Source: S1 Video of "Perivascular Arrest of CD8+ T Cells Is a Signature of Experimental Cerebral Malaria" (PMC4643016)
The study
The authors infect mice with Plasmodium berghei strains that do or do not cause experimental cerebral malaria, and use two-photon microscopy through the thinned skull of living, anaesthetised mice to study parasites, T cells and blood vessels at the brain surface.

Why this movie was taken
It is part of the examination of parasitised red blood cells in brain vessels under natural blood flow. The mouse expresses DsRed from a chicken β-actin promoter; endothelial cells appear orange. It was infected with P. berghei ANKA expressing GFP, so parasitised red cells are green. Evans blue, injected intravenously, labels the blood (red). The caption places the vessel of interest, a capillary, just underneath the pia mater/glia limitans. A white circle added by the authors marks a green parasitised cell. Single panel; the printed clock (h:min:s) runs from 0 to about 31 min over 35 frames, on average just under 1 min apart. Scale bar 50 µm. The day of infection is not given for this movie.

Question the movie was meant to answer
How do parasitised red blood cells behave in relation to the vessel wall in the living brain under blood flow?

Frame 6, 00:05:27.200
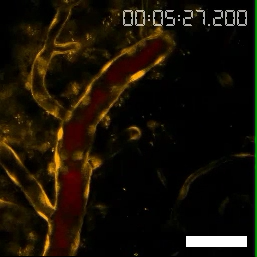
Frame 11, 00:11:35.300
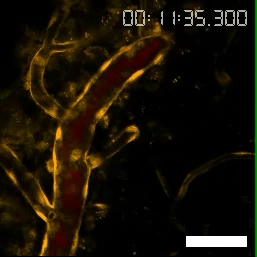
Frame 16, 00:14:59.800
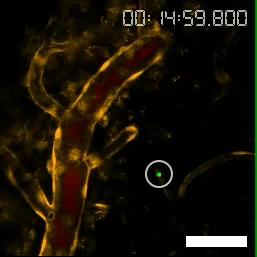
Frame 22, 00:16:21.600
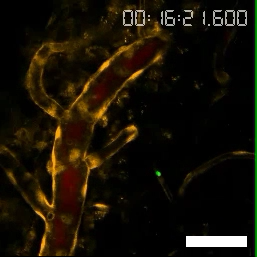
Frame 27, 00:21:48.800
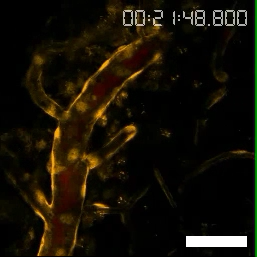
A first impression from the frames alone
A parasitised red cell stops in a capillary for one to four minutes, then leaves a still-visible vessel. Seen: the lined segment is empty at 13:38, holds a compact GFP spot within about 1 µm of the same place at 14:59 and 16:21, and is empty at 17:43 with its walls still in view. A freely flowing cell would leave in well under a second, and durable sequestration would have lasted longer. This intermediate hold is the movie's direct answer to its question. Inference: the channel between the walls looks only about 3-4 µm wide, narrower than a relaxed mouse red cell, so wedging or a local stall explains the hold without any adhesion receptor. Weak reversible binding is not excluded.

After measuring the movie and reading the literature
Infected red cell pauses briefly in brain capillary
In one film, one malaria-infected red blood cell appears to stay at the same spot in a tiny brain vessel for between about 1.4 and 4.1 minutes and then goes, which the authors already report as brief sticking, and the film cannot say whether it stuck to the wall, was squeezed, or sat in stopped blood.

What cannot be settled comes first. The first reader's explanation, wedging or a stall without adhesion, was not testable: the walls are not resolved at the spot, the dye signal in this capillary is too weak to read flow, and no non-ECM control exists, because the NK65 movies S6 and S7 contain no GFP cells.

The pause itself is real, but it is one event. A compact green spot is absent through 13:38, present at 14:59.8 and 16:21.6, and absent from 17:43: 2 of 28 distinct times. Frames 14-21 are one repeated scan. After registration the two positions differ by about 0.5 um, and the vessel keeps its wall signal when the spot vanishes. Two unrelated cells would match in time and place with a chance of about 0.3%, unless the site itself traps cells. The clock bounds the dwell between 81.8 and 245.4 s. The movie shows no flowing infected cells although S2 does by the same measure, so empty frames exclude only stationary cells.

Wedging has some support: wall peaks lie about 3 um apart nearby, and Nacer and colleagues saw late-stage infected cells squeeze through brain capillaries at about 1.2 um/s. Against it, this cell moved at under 0.01 um/s, a stop rather than a creep, and narrow capillaries are normally passed (established knowledge).

Other movies also count against wedging as a general explanation. In S5 two infected cells appear, stay about 300 and 273 s, and vanish; in S4 one stays about 164 s. All 3 sit in vessels about 9 um or wider beside a T cell or dye-bright body. They were picked by eye, and projections cannot place them inside or outside the wall. Automated counts in S4 did not exceed a time-shuffled null; in S5 only the two long events did. I therefore make no claim about how common such holds are.

The source paper already reports this event: the S1 caption says transient cytoadhesion, the text says weak binding removed by flow, Fig 2D-E shows and counts such cells, and the Fig 10 model includes transient contact. What remains is a dwell bound and the caution that adhesion is asserted rather than shown. I put mechanical holding at 50% and adhesion at 45%, in effect undecided. The finding is sound, ordinary and already in print.

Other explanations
1. Weak reversible adhesion (the authors' reading): fits the hold, and the S4/S5 holds in wider vessels favour it. No bond or wall contact is resolved, and Nacer saw no adhesion. About 45% of the cause.
2. Whole-capillary flow stall with the cell as passenger: dye signal too weak to test. Most ordinary stalls last under 8 s; inside the mechanical 50%.
3. Two different cells at one site: 0.3% by chance, but a site that itself traps cells would raise this; about 5%.
4. Cell slid just out of plane: the vessel stays in plane, but its upper end leaves the plane a few um away; about 10%.
5. Artefact, drift or duplicated frames: frame 22 is an independent scan; under 3%.
6. Parasite outside the wall or inside a phagocyte: walls not resolved at the spot; sudden loss argues against it; about 5%.

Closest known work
Nearest: PMC4643016 (source, opened), the same event as transient cytoadhesion. What is left as new is only the explicit dwell bound and the remark that adhesion is not shown. 
PMC3486917 (Nacer 2012, passages opened): late-stage infected cells squeeze through brain capillaries at about 1.2 um/s, put down to rigidity, and do not arrest unless trapped in blocked vessels. Same mechanical idea; differs in creep rather than a minute-scale stop. 
PMC4256476 (passages opened): infected cells do not arrest, leukocytes do. 
PMC4102563 (passages opened): leukocyte dynamics, no dwell data in what I read. 
PMC10495839 (passages opened): most ordinary capillary stalls under 8 s. 
PMC10647121 (passages opened): oxidised red cells stall in mouse brain capillaries, mostly clearing by 24 h; no malaria. 
PMC2947991, PMC3561179: abstract openings only.

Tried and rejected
Drift/focus loss as cause of disappearance: rejected. Frame duplication as the whole hold: rejected. Perfusion from Evans blue in the capillary: tried, signal too weak. Automated dwell counts in S4/S5 went against a general claim: 60-250 s holds 11 real vs 8-16 in time-shuffled nulls (S4), 9 vs 2-8 (S5); >=250 s holds 6 vs 3-6 (S4), 2 vs 0 in five shuffles (S5). Only the two long S5 events stand out. Other hits in crowded S5 vessels looked like chance linking. NK65 control: S6 and S7 have no GFP cells. My first draft called two of three S4/S5 sites 'wide' without measuring; chords are about 9-31 and 9-12 um (S5, threshold-dependent) and 53-60 um (S4).

